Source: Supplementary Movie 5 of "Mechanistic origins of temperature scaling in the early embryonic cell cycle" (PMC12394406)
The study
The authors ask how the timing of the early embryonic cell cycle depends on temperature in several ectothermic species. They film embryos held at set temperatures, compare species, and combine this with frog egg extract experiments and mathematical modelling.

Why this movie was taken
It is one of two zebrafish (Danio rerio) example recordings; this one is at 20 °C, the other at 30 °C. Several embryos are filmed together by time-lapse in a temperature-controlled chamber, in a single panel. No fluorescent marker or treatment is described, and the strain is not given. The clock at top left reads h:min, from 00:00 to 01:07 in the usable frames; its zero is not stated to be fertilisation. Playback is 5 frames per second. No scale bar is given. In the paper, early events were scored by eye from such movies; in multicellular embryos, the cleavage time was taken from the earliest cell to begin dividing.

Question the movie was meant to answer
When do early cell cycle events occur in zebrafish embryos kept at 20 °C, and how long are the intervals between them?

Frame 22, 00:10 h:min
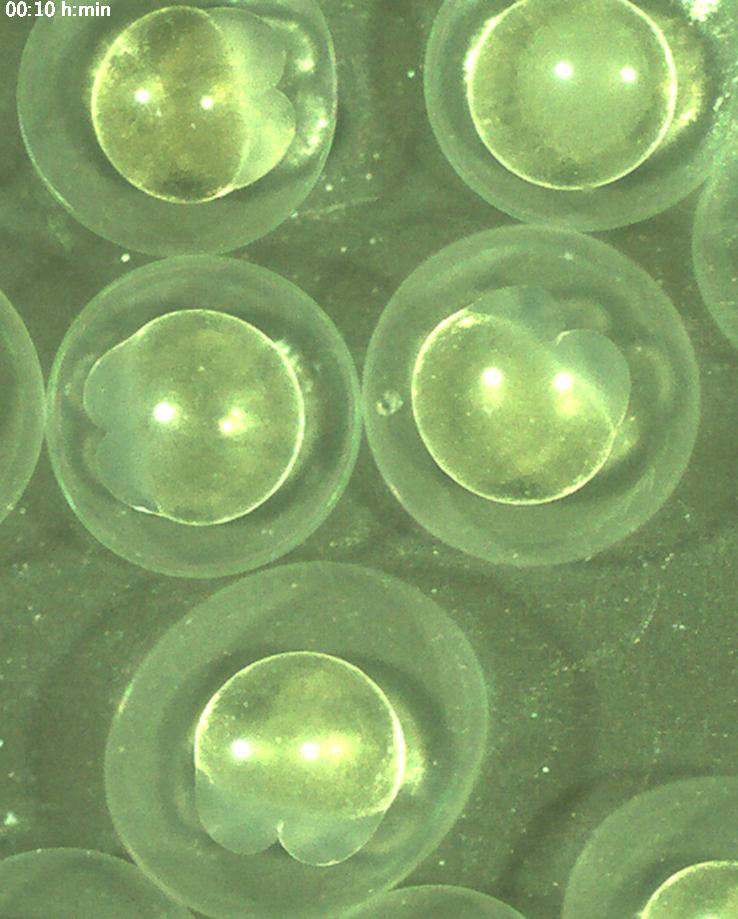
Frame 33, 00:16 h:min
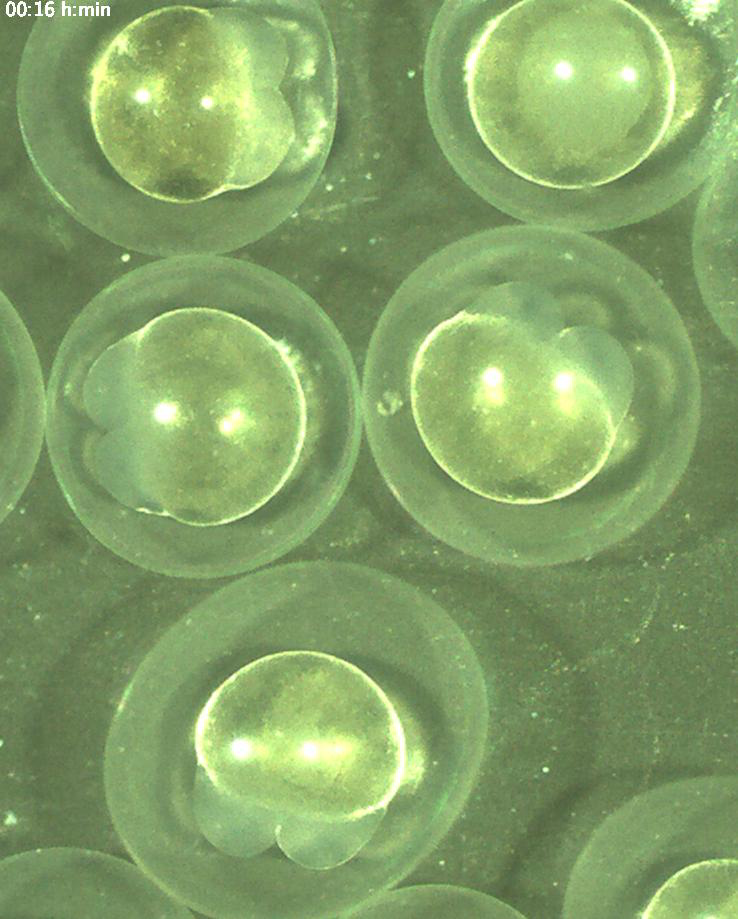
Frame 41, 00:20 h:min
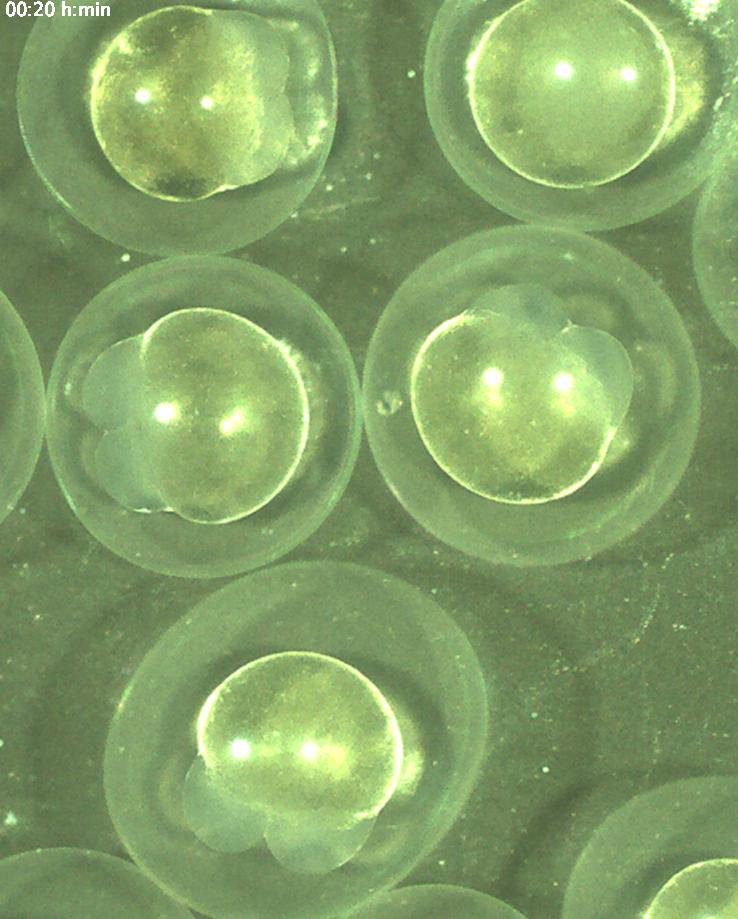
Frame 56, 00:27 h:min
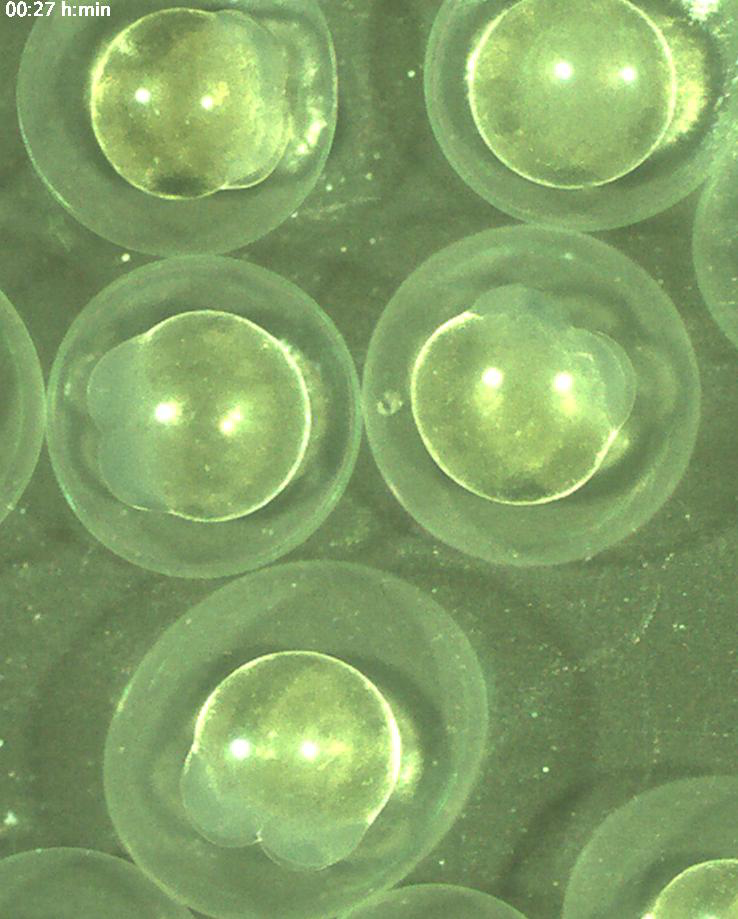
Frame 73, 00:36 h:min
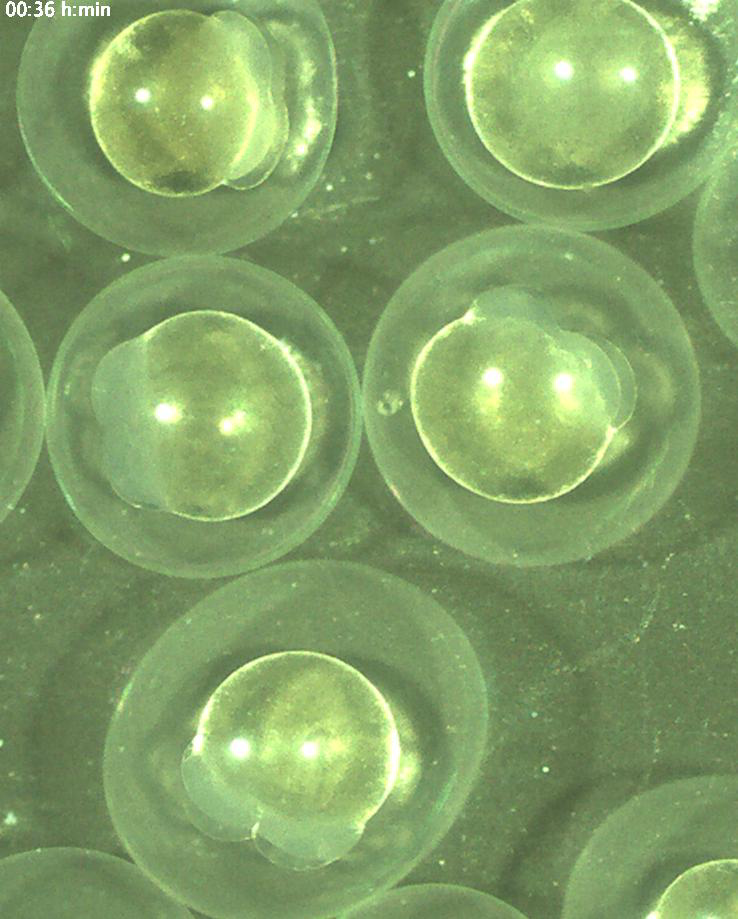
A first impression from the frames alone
Yolk–cap border sharpness oscillates and peaks ahead of the next furrow. Seen: in the upper-left embryo the border sharpens near 00:07–00:09, 00:32–00:34 and 00:57–00:59, and is blurred near 00:26 and 00:48, so the rising phase recurs about every 25 min. Its peaks come about 9 min before the next visible cleavage, while the lower embryo's crisp phases end only a few minutes before its own. Known: bulk actin waves separate ooplasm from yolk granules in zebrafish. Inference: the border could serve as a furrow-independent phase readout, and its lead over the furrow may differ between embryos or views. The second crisp phase also looks longer and stronger than the first.

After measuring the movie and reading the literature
Zebrafish yolk border sharpens once per cell cycle
In one zebrafish embryo at 20 °C the line between yolk and dividing cells turned crisp and blurry about every 25 minutes, and in three of three measured embryos at 30 °C about every 13 minutes, with the crisp phase coming before the next division; the cause was not tested.

The decisive tests of cause (actin imaging, actin inhibition, cell-cycle arrest) cannot be run on these movies. What follows concerns what is seen.

In the cleaving zebrafish embryo a clear cap of cells sits on a granular yolk cell. In the upper-left embryo at 20 °C border contrast nearly doubles and falls back, peaking at 12.5, 38 and 61 min, with troughs at 25.5 and 49.5 min and a recurrence of 24.5 min. The first reader's times mark the onset of sharpening. The second crisp phase is not longer or stronger by the multi-strip measure, though single strips disagree.

This regular three-peak series is 1 of 4 embryos. The border changes clearly more than control edges in 3 of 4; lower and middle-right have two peaks each with irregular recurrences (28.5 and 34.5 min), and middle-left is no stronger than a control limb. Two pairs of embryos run out of step, which speaks against lighting or focus.

At 30 °C, 3 of 3 measured embryos recur at 13.0-13.5 min. That roughly follows the cleavage periods in Fig. 2B, so I take the change to be locked to the cell cycle. Peaks lead the next furrow by about 5-15 min at 20 °C and 3-4.5 min in the 30 °C middle embryo, with furrows read by eye. View decides when a furrow is seen, so a difference in lead between embryos cannot be claimed.

Several results count against a simple boundary reading. At 30 °C the border exceeds its one control limb only 2-3 fold, and that limb has the same 13.5 min cycle. The upper-left vegetal limb has small peaks near the border's. In one 30 °C embryo the yolk limb moves with sharpness (r=-0.7), but other shape traces follow weakly. Cells bulge and the margin notches in crisp phases. So the whole yolk cell probably changes shape each cycle, and geometry may explain much of the signal. Renewed exclusion of yolk granules by actin is untested.

The source paper reports only cleavage timing for zebrafish in the places searched; Figs 3-7 were not opened. The nearest work opened shows zebrafish cytoplasm stiffening and softening each cycle (PMC12916326). What is left as new is an unlabelled border signal repeating over several cleavages at two temperatures. Shamipour et al. and older fish embryology could not be checked. It is a real, modest new case of known behaviour.

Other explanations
1. Cell and yolk shape alone: rounding turns the interface edge-on and adds a refracting line. For: bulging and notch with crisp phases; limb motion and limb contrast cycle at 30 °C. Against: granules at the border visibly spread and clear; upper-left limb and notch traces follow sharpness loosely (r -0.41 to 0.26 at zero lag), though that tracker jumps. About 0.5, not excluded.
2. Actin-driven segregation renewed each cycle. For: recalled mechanism in the zygote (Shamipour 2019, unopened). Against: nothing here tests it. About 0.35 as a contributor.
3. Rotation. For: lower embryo and caps reorient slowly. Against: upper-left yolk texture drifts 3 px without cycling; other embryos' rotation not tracked. 0.05.
4. Focus or lighting. For: 30 °C embryos vary nearly together (r 0.36-0.65), and a control limb shares the period. Against: at 20 °C two pairs are out of step, and controls change less. 0.04.
5. A true difference in lead between embryos: leads range about 5-15 min but furrow time depends on view; cannot tell.

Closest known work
Nearest opened: PMC12916326 (keyword passages): zebrafish early cleavage; cytoplasm stiffens in interphase and softens in M-phase, with furrow ingression in M-phase over several cycles. Same: embryo, stage, cell-cycle-locked mechanics. Differs: fluorescence and rheology; no label-free border sharpness in the passages read. Left as new: only the unlabelled border signal repeating over several cleavages at two temperatures.
PMC5498032 (keyword passages): yolk-blastodisc boundary and blastodisc thickness with myosin-1 inhibition; no per-cycle sharpness in the passages read.
PMC5636809 (abstract only): Cdk1-guided surface contraction waves in starfish oocytes.
Shamipour et al., Cell 2019 (not opened; seen in the reference list): recalled as cell-cycle-coupled bulk actin segregating ooplasm from yolk granules.
Older fish work on rhythmic yolk or blastodisc contraction (Roosen-Runge, Yamamoto): recalled, not checked.

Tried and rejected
Maximum gradient on single lines: noisy, caught outlines and highlights; the strip through a highlight showed no useful cycle. Colour-ratio kymographs: blocky chroma compression. Limb and notch tracking: jumps for cap apex, lower cap and middle-left notch; weak or lagged correlations (upper-left -0.41 to 0.26 at zero lag; lower 0.1; middle-left 0.01; 30 °C notch -0.07; 30 °C middle limb 0.27), against a tight shape link. Middle-left embryo: not above control. Longer, stronger second phase: not supported, metric-dependent. Comparing lead as a fraction of the cycle between temperatures: not pursued, furrow onset depends on view.

